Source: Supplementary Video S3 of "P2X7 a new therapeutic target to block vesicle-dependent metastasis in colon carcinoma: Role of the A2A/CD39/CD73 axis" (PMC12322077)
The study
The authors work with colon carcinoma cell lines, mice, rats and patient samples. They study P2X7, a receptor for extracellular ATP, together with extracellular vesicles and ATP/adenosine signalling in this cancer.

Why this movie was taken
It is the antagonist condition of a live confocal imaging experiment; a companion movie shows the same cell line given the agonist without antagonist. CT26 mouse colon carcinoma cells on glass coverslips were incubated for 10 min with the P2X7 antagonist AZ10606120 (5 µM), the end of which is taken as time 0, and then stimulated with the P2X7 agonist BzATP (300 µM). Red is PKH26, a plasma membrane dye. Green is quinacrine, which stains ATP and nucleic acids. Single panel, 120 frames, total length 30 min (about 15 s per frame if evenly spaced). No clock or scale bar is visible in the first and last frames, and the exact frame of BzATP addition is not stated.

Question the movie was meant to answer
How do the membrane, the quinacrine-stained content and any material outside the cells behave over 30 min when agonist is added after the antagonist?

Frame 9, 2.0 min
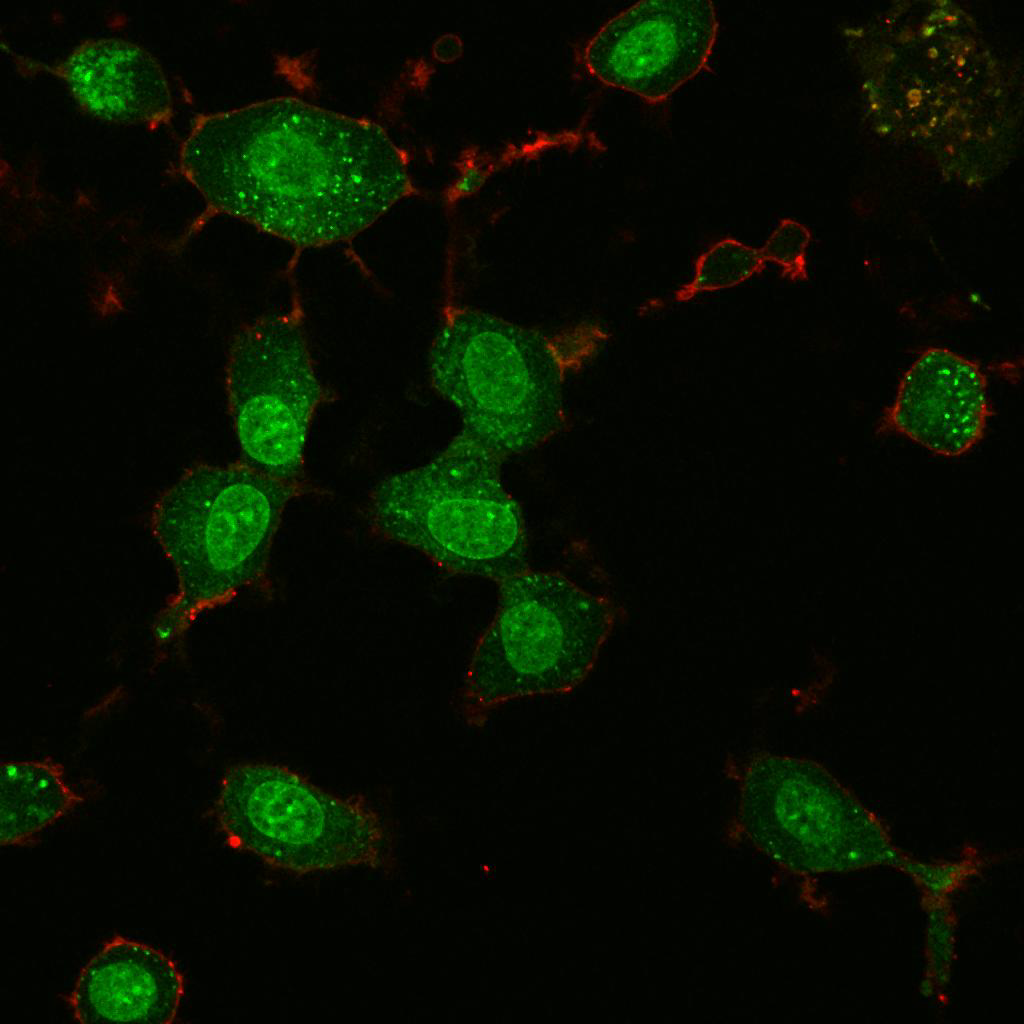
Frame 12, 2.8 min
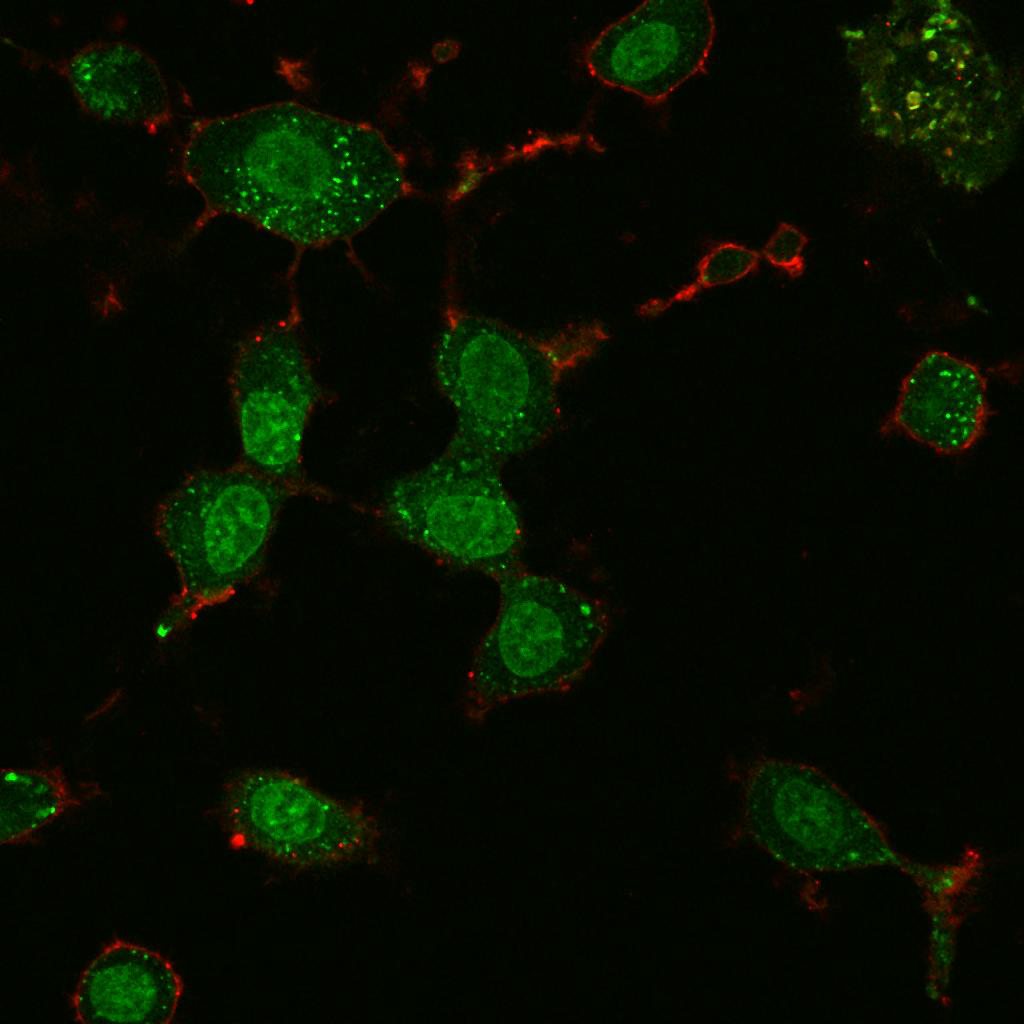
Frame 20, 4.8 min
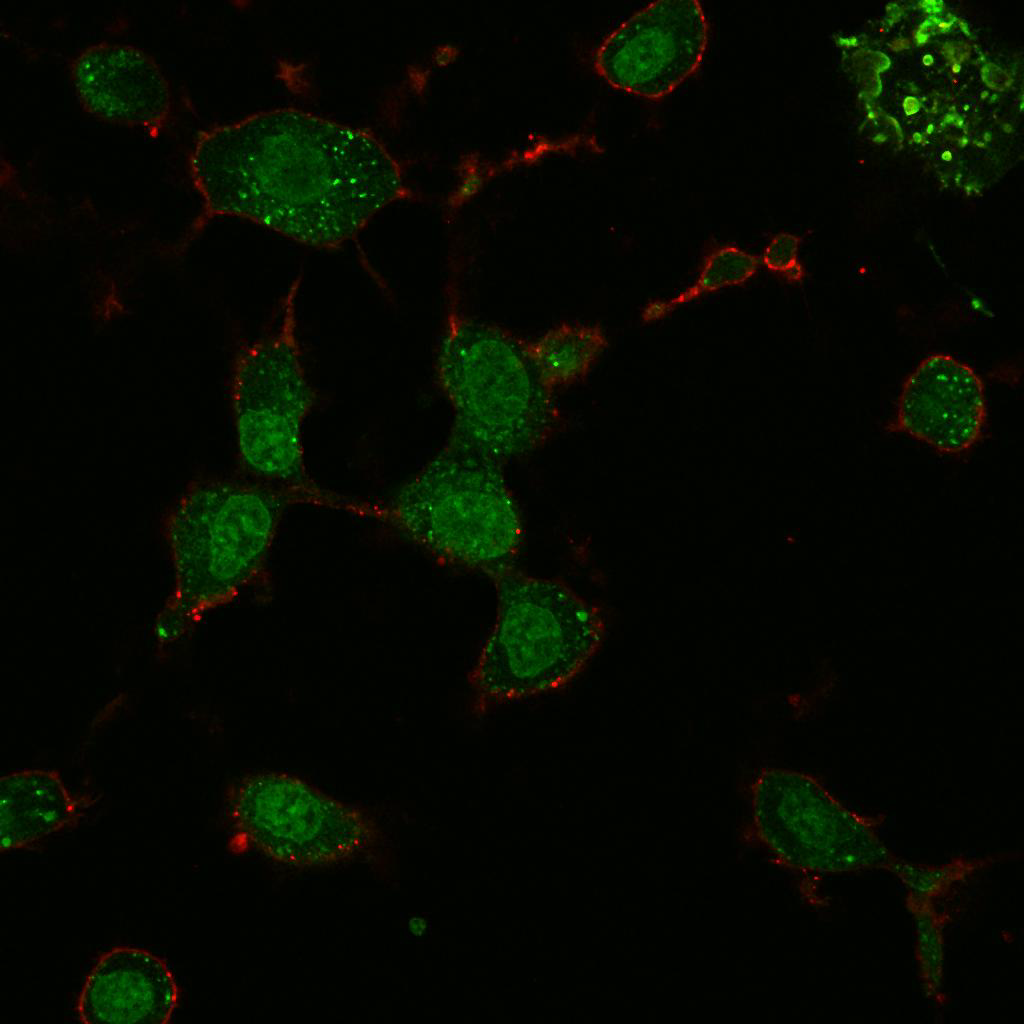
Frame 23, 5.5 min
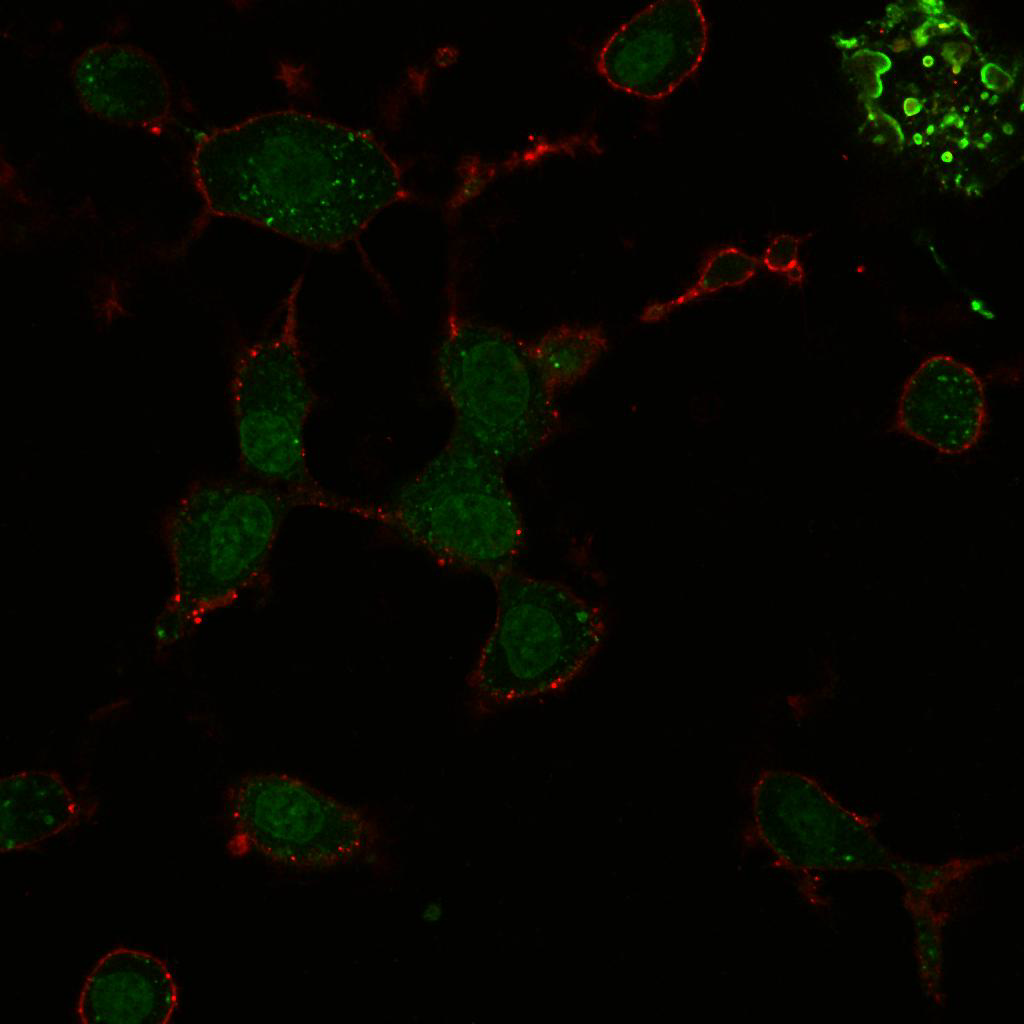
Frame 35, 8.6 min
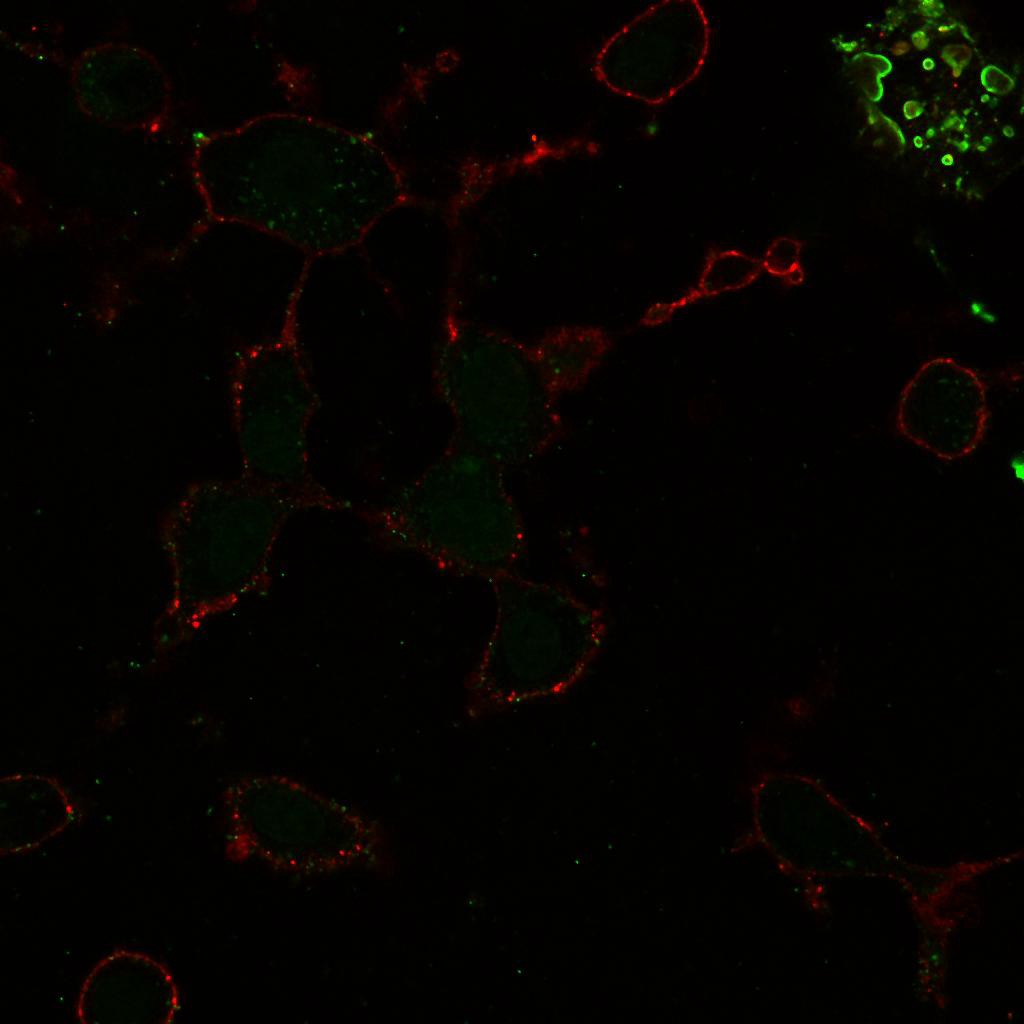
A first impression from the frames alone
Intact cells abruptly lose quinacrine from nucleus, cytoplasm and puncta together, while a dead-looking cell keeps it. Frames: nuclear stain is steady until about 4.3 min, near 40% by 5.5 min and about 10% by 8.6 min. PKH26 outlines stay closed, and the dead-looking cell loses only about a quarter of its signal from 5.5 to 8.6 min. Knowledge: quinacrine is a weak base held by nucleic acids and acidic lumens. Granule exocytosis would mainly empty puncta, and bleaching should also dim the dead cell. Inference: free dye in the medium fell suddenly, by dilution or by binding to anionic BzATP, and intact cells re-equilibrated. The dead cell's membranes may bind dye too tightly to follow. The agonist-alone movie falls at nearly the same time, so the quinacrine drop should not be read as ATP release without a dye control.

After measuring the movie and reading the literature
Green ATP dye leaves whole cells, then returns
In both colon cancer (CT26) movies the green ATP/nucleic-acid dye drains from nucleus, cytoplasm and granules together within about two minutes, with or without the receptor blocker, and it comes back fully in one movie and partly in the other, so the dimming by itself is not good evidence that ATP was secreted; what removes the dye is untested.

The cause of this dimming cannot be tested from the files: there is no vehicle, cell-free or P2X7-null movie and the addition frame is unknown. What can be seen is clear.

Quinacrine is a fluorescent weak base often used as an ATP label. In movie 3, after the P2X7 blocker, the intact CT26 cells keep a steady stain from about frame 13 to 18 and then lose it. All 11 measured cells or clusters reach half-loss at frame 21.8, spread 0.16 frame, and 10-18% by frame 35. Nuclei, cytoplasm and puncta fall almost in parallel, puncta slightly faster, while red outlines remain. The observation is confirmed, with one change: the dead-looking corner cell first brightens (27 to 37 between frames 12 and 23) and then declines by 31%.

The companion movie repeats the fall in 6 of 6 regions without blocker (half-loss at frame 19.3). There the green returns mainly between frames 54 and 65, ending at 102-179% of baseline, mostly nuclear and cytoplasmic. In movie 3 return is partial, 36-52%. Bleaching cannot reverse, secreted ATP would not restain nuclei, and the blocker does not protect. Together these argue against reading the dimming as mainly P2X7-driven ATP release, in two movies, one per condition. An unrecorded dye or medium change in movie 1 is not excluded.

The first reader's mechanism, less free dye in the bath, is only partly supported. Cell-free green falls with or slightly before the cells in both movies, but by a few grey levels, and in movie 3 it never recovers while cells do. In movie 1, bath specks come and go with the cell signal (r = -0.93) and most lack PKH26 colour, as dye aggregates would. Against this, they hold in plane only about 5% of the lost green, 11-34% of green specks do show red excess, and in movie 3 they come late and persist during recovery. Dilution, pH or salt changes remain open. Movie 2 is confounded.

The paper reports particle release and its reduction by the blocker. The loss and return are not mentioned in the text read, though Fig. 1B pictures part of the fall; Fig. 1A, apparently another field, still shows green cells at 5'. Its nanosight, blot and luciferase data do not depend on quinacrine. The nearest opened paper uses the same dyes in melanoma and reports quinacrine-positive vesicles; others read puncta loss as exocytosis. Weak-base trapping and non-specific dye particles are known. What is left as new is a cell-wide, blocker-insensitive loss with return: a dye caveat of a known kind. Vehicle addition and a cell-free quinacrine-BzATP mix would settle it.

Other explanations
1. P2X7-driven ATP/vesicle exocytosis as the main cause of the dimming: about 10-15%. For: specks coincide with dimming in movie 1, are fewer with AZ (at most 53 vs 257, areas differ), and puncta fall slightly earlier and deeper. Against: nuclei and cytoplasm lose as much; deeper loss with blocker; full return in movie 1. Genuine vesicle release may still occur alongside; these movies cannot exclude it.
2. Simple dilution on addition: about 20%. For: synchronous, blocker-independent, background falls. Against: full fast return in movie 1 needs new free dye; loaded fibroblasts retain quinacrine after washout (PMC4614855; other cells, longer loading).
3. pH or salt change acting on a weak base: about 15%. Untested.
(2, 3 and BzATP binding are the parts of the broad 65% class.)
4. Quenching or inner filter rather than dye movement: about 10%. For: fast and reversible. Against: corner cell brightens while neighbours dim (one cell); clumps stay bright.
5. Bleaching, focus or display scaling for frames 18-28: under 5%. Against: red persists, corner cell rises, signal returns.
6. An unrecorded intervention (dye re-addition or medium change) causing the return in movie 1: possible, about 20% for the return; not described in Methods. It would weaken the reversibility argument.
7. P2X7 permeabilisation explaining movie 1 overshoot of nuclei and cytoplasm: about 30% for that feature only; CT26 take up ethidium on BzATP, one movie each.

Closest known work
Nearest opened: PMC8599616 (quinacrine passages): same dyes, BzATP 500 µM, melanoma cells; reports quinacrine-positive vesicles; no cell-wide loss, return or dye control in the passages read.
PMC3444318 (opened, passages): puncta dim after ATP in olfactory slices, read as ATP release; a puncta-free region barely changes, unlike here.
PMC5744399 (opened, passages): single-vesicle quinacrine loss read as exocytosis.
PMC4614855 (opened, passages): quinacrine is a trapped weak base, released by bafilomycin, retained on washout; no nucleotide-induced loss seen.
PMC12087298 (opened, passages): PKH26 non-specific particles resemble vesicles; different dye.
PMC11312912 (opened by word search): no quinacrine text.
PMC4750035, PMC10531279 (abstract only).
LEFT AS NEW: a cell-wide, blocker-insensitive quinacrine loss with return. Nine searches found no report, but they match titles and abstracts only.

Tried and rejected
Bleaching (movie 1 returns fully). Focus as cause (a jump exists at frames 7-10, not at 18-28). Global display scaling of the main fall (corner cell rises). Duplicate frames (none in any movie). Reading the tint of specks as PKH26: R and B are about equal in movie 1, as codec desaturation of tiny spots would give, with red spots as positive control; this failed for a minority of specks. Movie 2 as a repeat: cytoplasm 46.9 to 19.7 in one frame (15-16) while red rises 53 to 73 and background red doubles; partly saturated puncta fall only 232 to 211. Specks as the complete sink: rejected, 5% of the loss in plane and late in movie 3. Background as proof of falling free dye: weakened, it does not recover in movie 3.

